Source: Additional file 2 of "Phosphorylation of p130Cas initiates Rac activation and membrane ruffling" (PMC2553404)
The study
The authors use SYF cells, mouse embryonic fibroblasts lacking the Src family kinases Src, Yes and Fyn, and force an engineered Src kinase to bind and phosphorylate one chosen substrate, such as p130Cas. They then ask what that single phosphorylation does to signalling, the actin cytoskeleton and the cell membrane.

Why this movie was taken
It is a comparison condition in a set of live-cell movies that also includes SYF cells without Src, SYF cells with the engineered kinase and p130Cas, and fibroblasts with or without p130Cas. Here the cells are SYF cells reconstituted with c-Src, transfected with GFP-actin (green, reports actin) and kept in normal growth medium at 37°C, about 24 h after transfection. Single green panel. According to the methods, a single cell was imaged by confocal microscopy for about 20 min, as five to six Z-slices of about 0.6 µm each, combined with Imaris software. The file has 50 frames; the exact frame interval is not given, and no clock or scale bar is visible in the frames seen.

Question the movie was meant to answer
How do the cell membrane and actin behave over time in SYF cells in which c-Src has been put back?

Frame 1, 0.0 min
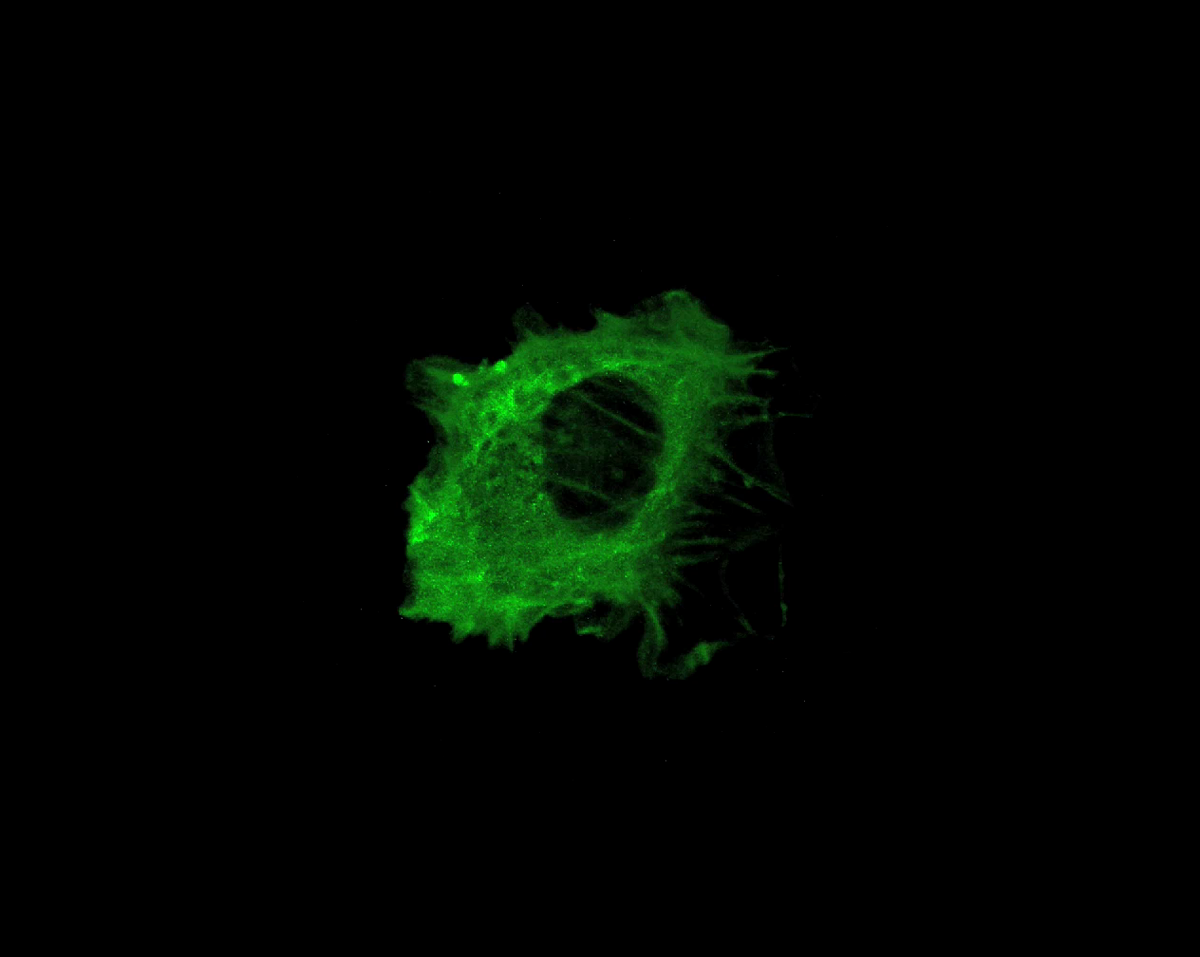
This fibroblast shapes its edge by balancing actin assembly, which pushes the membrane out, against myosin contraction and adhesion turnover, which pull it in and let it go. In fibroblasts generally, c-Src acts at integrin adhesions, where it phosphorylates p130Cas; this recruits Crk and DOCK180, activates Rac, and so drives Arp2/3-dependent branched actin in lamellipodia and ruffles. SYF cells lack Src, Yes and Fyn, so restoring c-Src tests how the edge behaves when one kinase can again act on its many substrates, a reference for forcing phosphorylation of p130Cas alone.

The cell is well spread and has no single dominant front. GFP-actin, which reports both filaments and unassembled monomer, fills the cytoplasm diffusely and outlines the nucleus as a dim oval; a few thin bundles cross it, probably stress fibres above or below the nucleus. Actin is denser in patches at the margin farthest from the nucleus, and broad lobes and a curled flap elsewhere look like lamellipodia or ruffles. On the margin nearest the nucleus, the cell bears long, thin spikes and threads reaching well past its body. These are probably retraction fibres left where the edge withdrew from anchored sites, though filopodia are possible. Only later frames can show which edges are moving.

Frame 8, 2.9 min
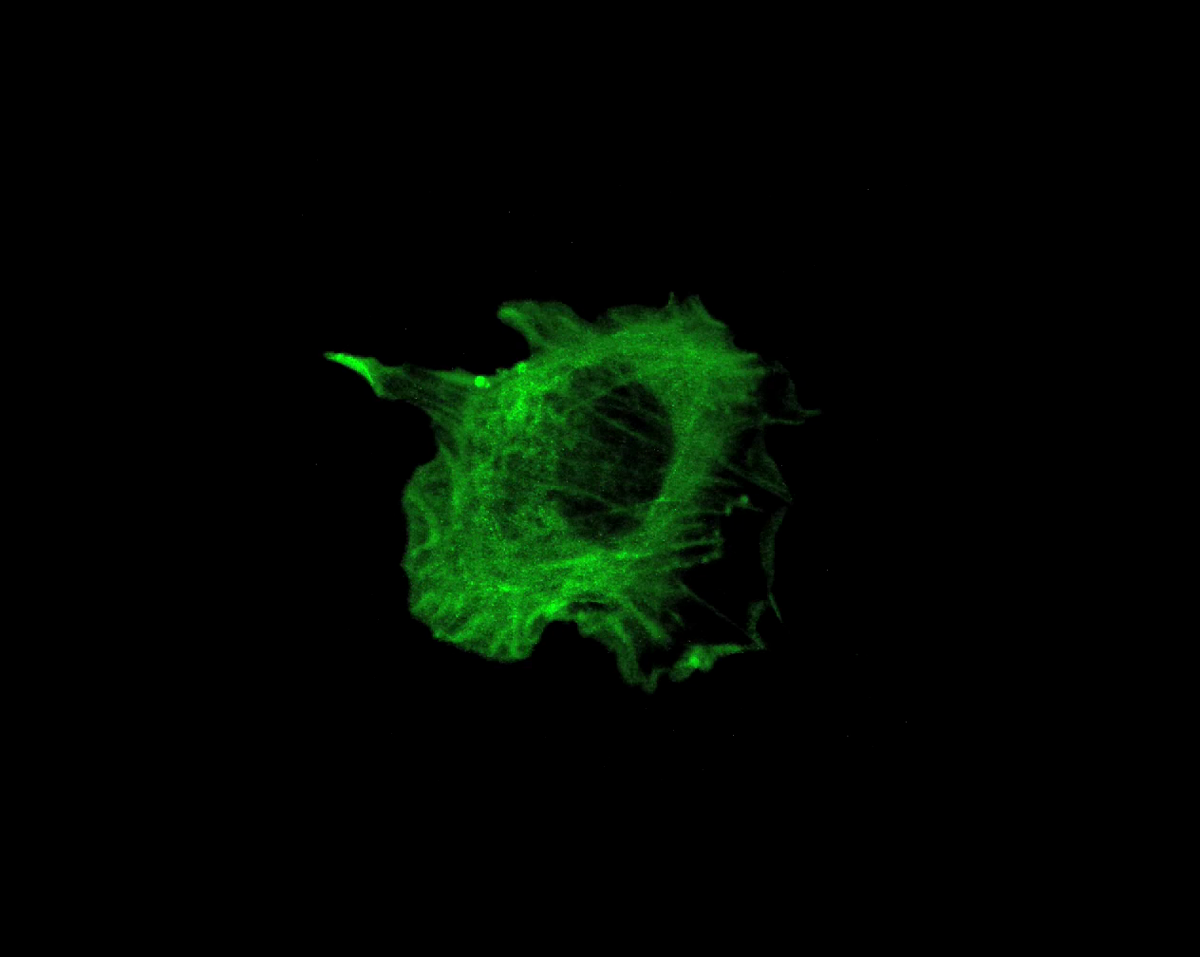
The cell is now protruding at several margins at once, without choosing one front. The margin farthest from the nucleus started out jagged, threw up brief, actin-dense folds that look like ruffles, and then spread into smooth, rounded lobes, with ribs and curved bundles of actin behind the edge. This is what branched assembly at a lamellipodium would produce, with some filaments probably bundled by myosin and growing adhesions. Nearby, the cell drew a short lobe out steadily into a long arm; its tip became actin-dense only late, through local assembly or folding of the membrane.

On the nuclear side, several outer attachment points stayed put while the nucleus shifted about a tenth of its width toward them, so the shift is probably real rather than drift. Fixed tips fit anchored fibres better than exploring filopodia. Faint curved bands spanned some of these fibres from the start; by about 1.6 min a new one had bridged two anchors, and an inner one moved outward and merged with the outer thread. That side is therefore not purely retracting; membrane is probably spreading between the anchors. Src-driven adhesion turnover could support this remodelling, though this cell alone cannot show it.

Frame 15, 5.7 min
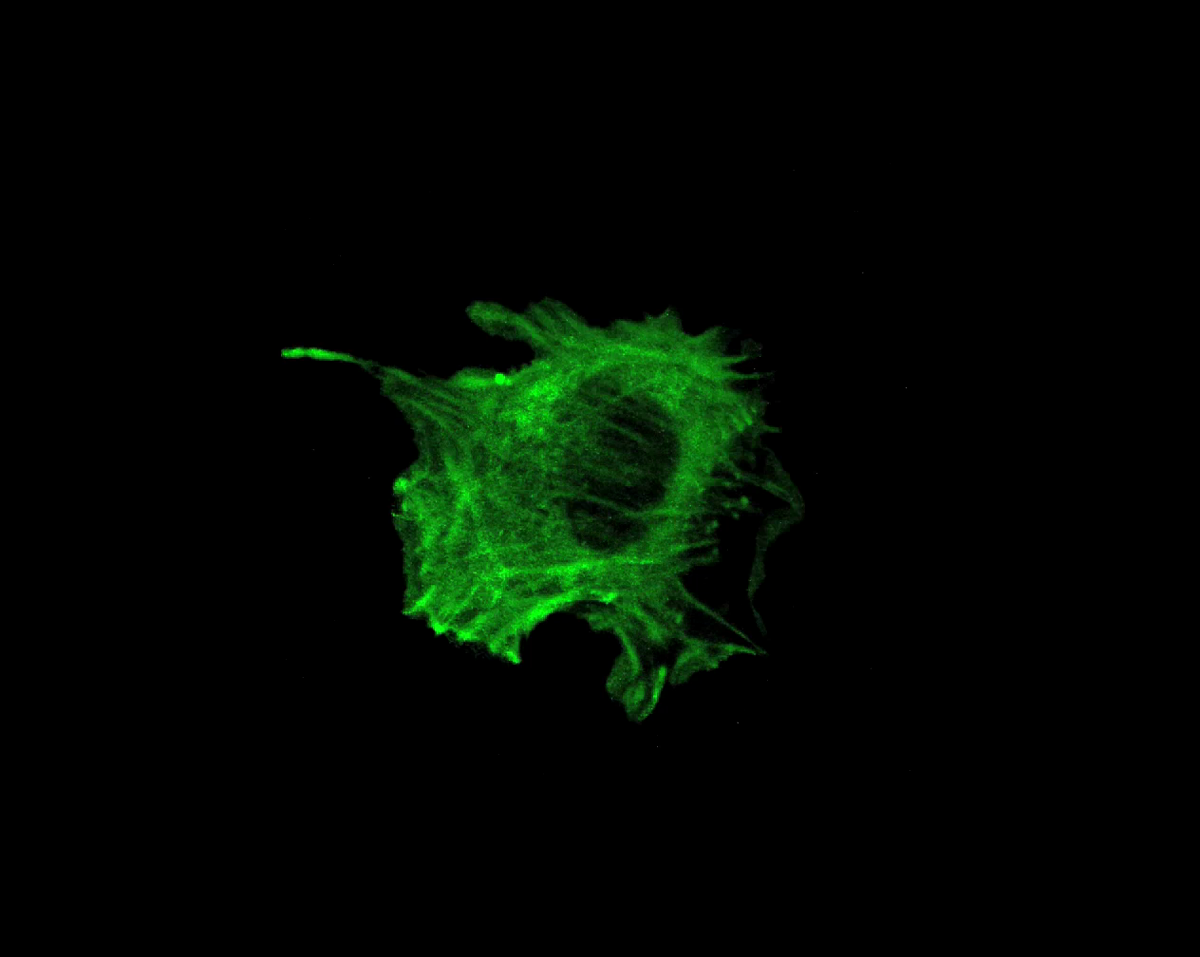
The cell's far margin has switched from smooth spreading to folding and tension-bearing. Its rounded lobes first gained actin-dense rims and curved bands, which fit ruffles folding back, then broke up into a jagged edge whose short, thick actin wedges probably end at adhesions. A heavy arc now lines the neighbouring concave margin, and bundles converge on a star-like node inside the lobe. Myosin pulling filaments together between anchored points could produce both, though local assembly may contribute.

Protrusion continues elsewhere, so the cell still has no single front. The long arm kept advancing, with a dense tip and a thinned neck, until it reached the image limit at about 4.9 min; whether it then stopped or grew on cannot be seen. Two blunt lobes, one near it and one on the lower margin, kept extending. On the nuclear side, one outlying fibre shortened late while the band between anchors bowed outward and changed shape, which supports a flexible membrane sheet there. Such cycling fits rapid adhesion and actin turnover, but c-Src's own contribution is untested here.

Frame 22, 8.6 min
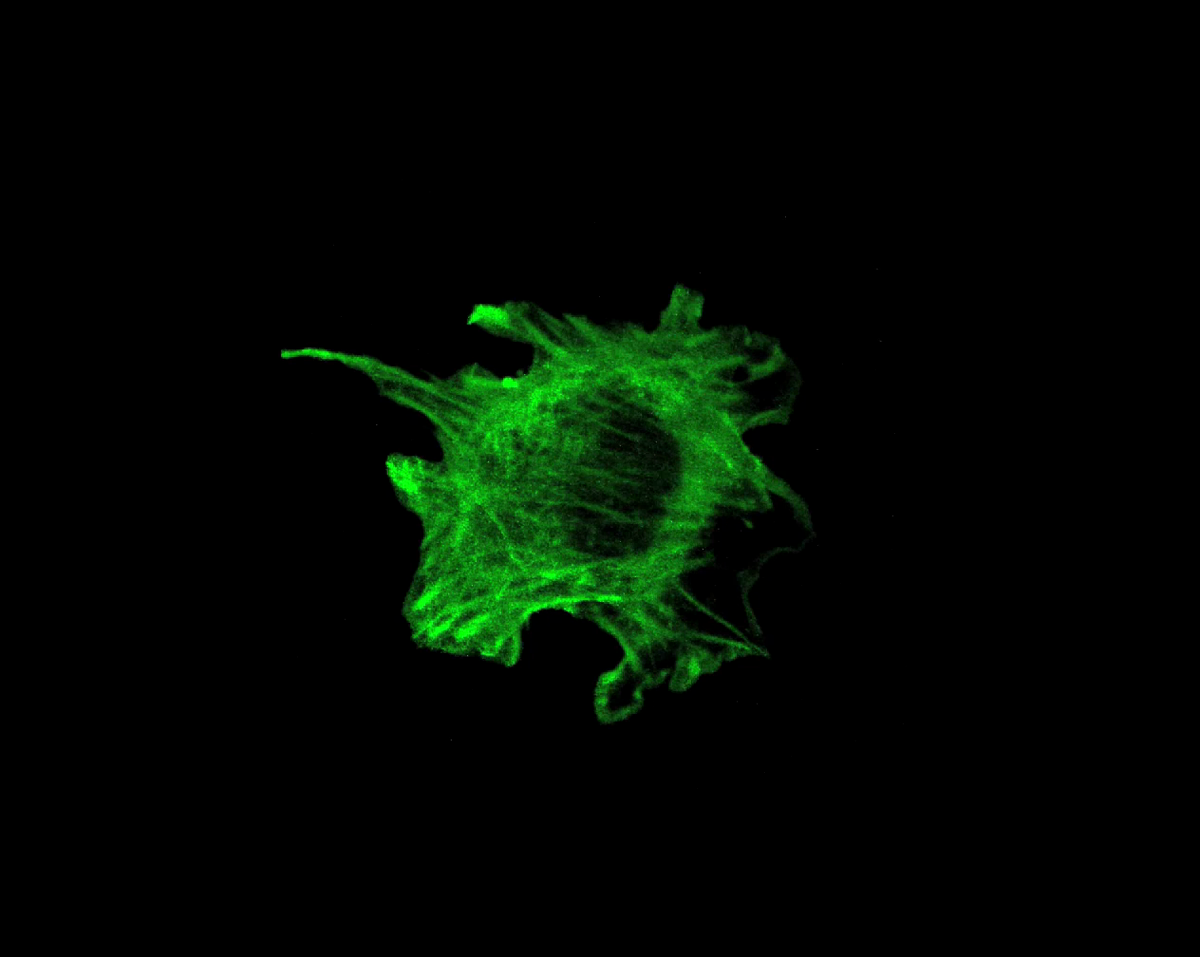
The cell has resumed spreading at its far margin while keeping its contractile bundles in place. From about 6.1 min a thin sheet advanced past the actin wedges, which now lie as short, parallel bundles behind a smoother edge. This strengthens the idea that they end at adhesions: branched assembly probably pushes membrane forward while anchored bundles mature. The heavy arc thinned into a smooth cable along the concave margin, and a bundle from the star-like node sharpened, suggesting actin is consolidating under tension.

Beside the nucleus, the cell filled the gaps between some spikes with a faint, broad lobe, and from about 7.3 min raised a blunt protrusion nearby. The older outer band instead narrowed to a thread, and the dots inside it dwindled to one, so neighbouring stretches are spreading and withdrawing independently. The lower lobe became a rim around an actin-poor centre, probably thinned or lifted membrane. The long arm's tip showed just inside the image limit from about 6.9 to 7.8 min, so it had paused or drawn back slightly there before reaching the limit again.

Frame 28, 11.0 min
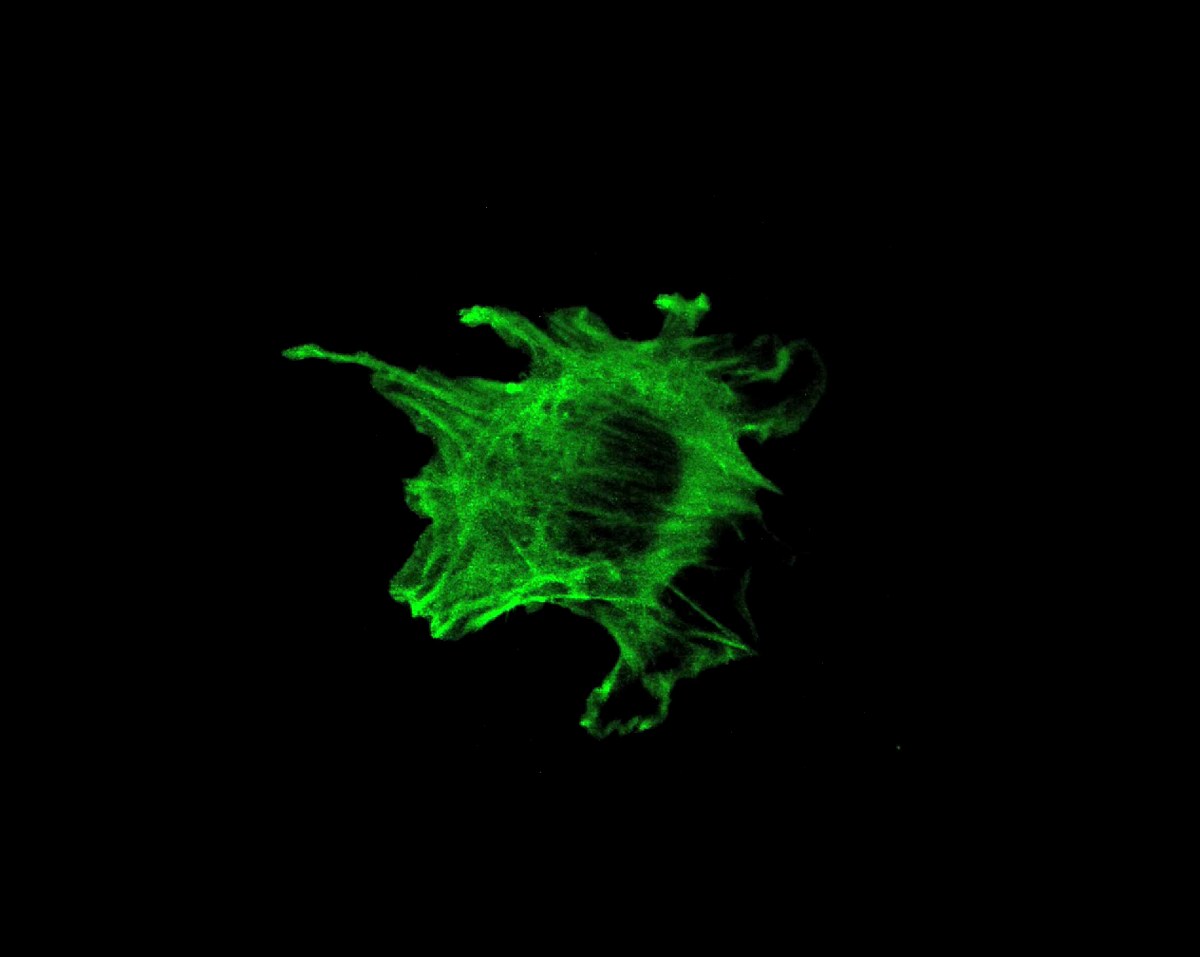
The cell's far margin has swung from spreading back to contraction, and its tension is now borne by fewer anchor points. By 9.4 min the thin sheet had drawn back to the tips of the actin wedges. From 9.8 min the corner beside the concave margin withdrew, leaving short spikes that were nearly gone by 11.0 min; these are probably retraction fibres. The wedges became longer bundles, and a thick cable now runs from the lobe's tip along the widened concave edge, as expected if myosin pulls filaments into line once adhesions let go. The neighbouring blunt lobe collapsed to a dense knot by 10.2 min, then reopened as a small ruffle.

On the nuclear side, the outer band faded and had largely gone by 10.6 min, probably through release or thinning, leaving a tapered spike at its base. Yet the broad lobe above it spread a faint sheet outward and the lower rimmed lobe widened, so protrusion and withdrawal remain locally controlled.

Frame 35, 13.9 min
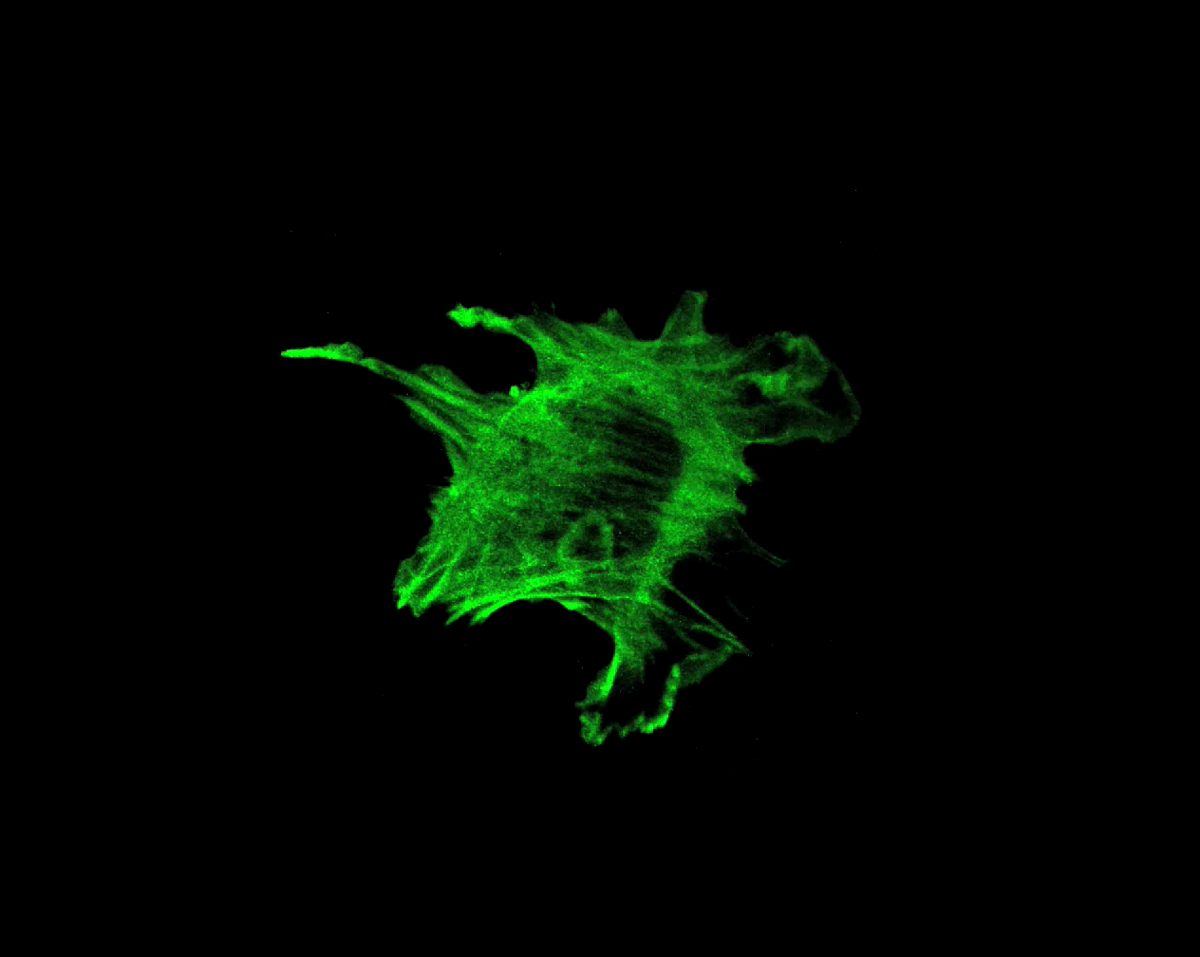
The cell has opened a ring of actin near the nucleus, beside the cable lining the concave margin. It began at about 11 min as a small loop against the cable, and its front has since moved steadily into the nuclear region, by roughly a tenth of the nucleus's width per minute, around an actin-poor centre. An expanding ring suggests assembly at its outer edge and disassembly inside. Candidates are a circular dorsal ruffle on the upper surface, or, on the lower surface, a podosome rosette, as known in Src-transformed fibroblasts (PMC5765046), or an adhesive actin wave, seen occasionally in primary mouse embryonic fibroblasts (PMC3206032). GFP-actin in combined Z-slices cannot say which surface it lies on.

The far margin briefly spread a thin sheet between its bundles, until about 11.8 min, then withdrew to a serrated edge with bundles ending at its points. The sheet below the long arm also drew back, baring bundle tips, again suggesting contraction between persistent anchors. On the nuclear side, a tapered spike shortened to a stub by about 13 min, while the neighbouring broad lobe kept advancing and gathered actin-dense folds, probably ruffles. Protrusion now outpaces withdrawal mainly there.

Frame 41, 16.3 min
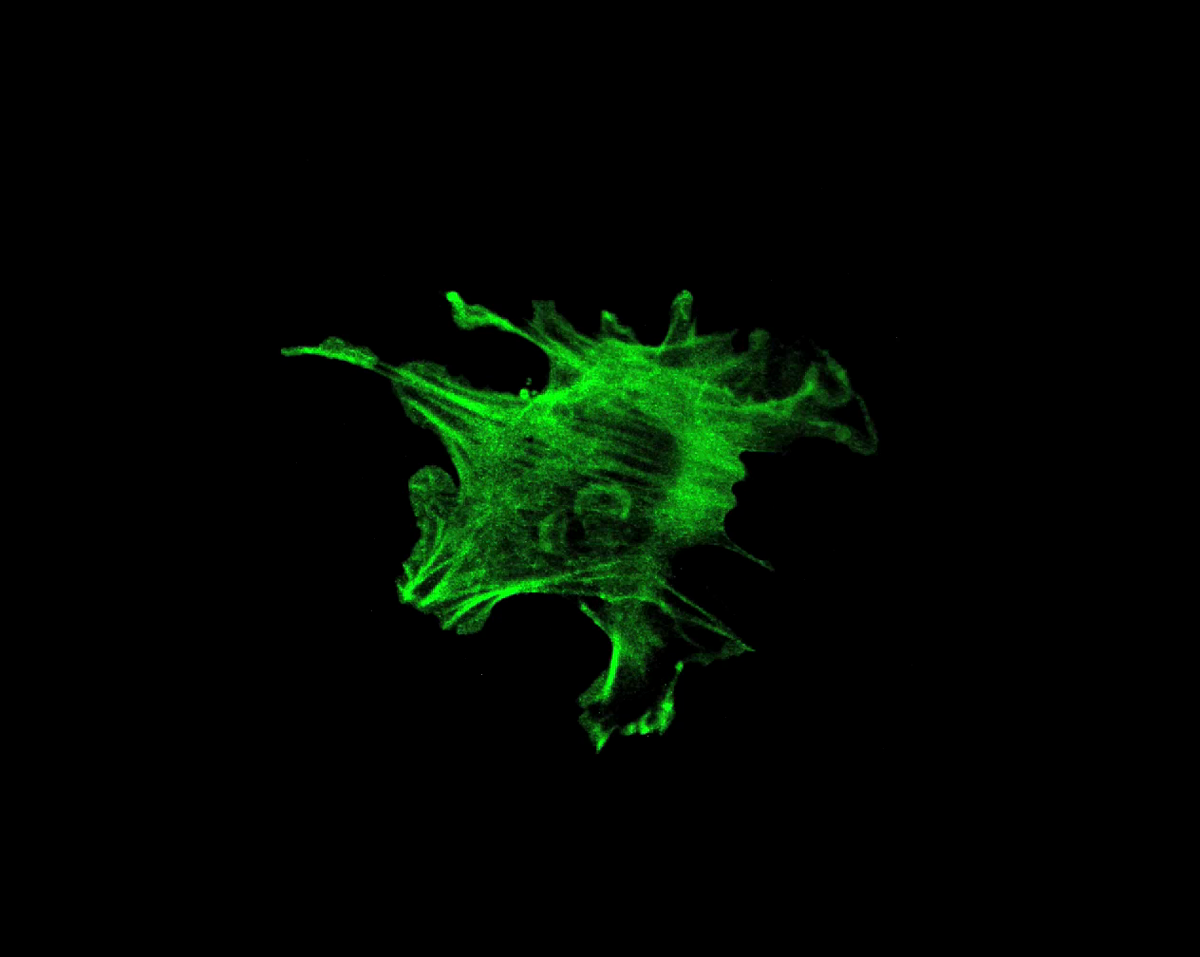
The cell's actin ring has behaved like a travelling wave of assembly. It widened to about half the width of the nucleus by 15.5 min, when an inner fold appeared, then broke up by 15.9 min and left two separate arcs, one reaching into the nuclear region. Such rapid splitting probably means filaments disassembled along parts of the ring while new ones polymerised elsewhere. The whole ring lasted about 5 min, which argues against a mature podosome rosette: in Src-transformed NIH3T3 cells, rosettes assembled de novo lasted a median of about 3.4 h (PMC5765046). Circular dorsal ruffles do split into arcs but rarely cross the nucleus (PMC4289068), and adhesive actin waves on the lower surface, studied in U2OS cells, last about 7 min (PMC3206032), so either of these remains possible.

The far margin has swung back to spreading. A small protrusion appeared there around 14.7 to 15.1 min and rounded into a ribbed lobe by 16.3 min, while thin sheets advanced around the bundle tips, which stayed nearly fixed. Anchored stress-bearing bundles and probable branched assembly thus coexist.

On the nuclear side, the broad lobe's tip pushed further out as its folds gathered into a long ridge and the membrane between faded, probably thinning. Its lower neighbour kept a cable under apparent tension, but its outer rim sharpened into points, suggesting local withdrawal between anchors.

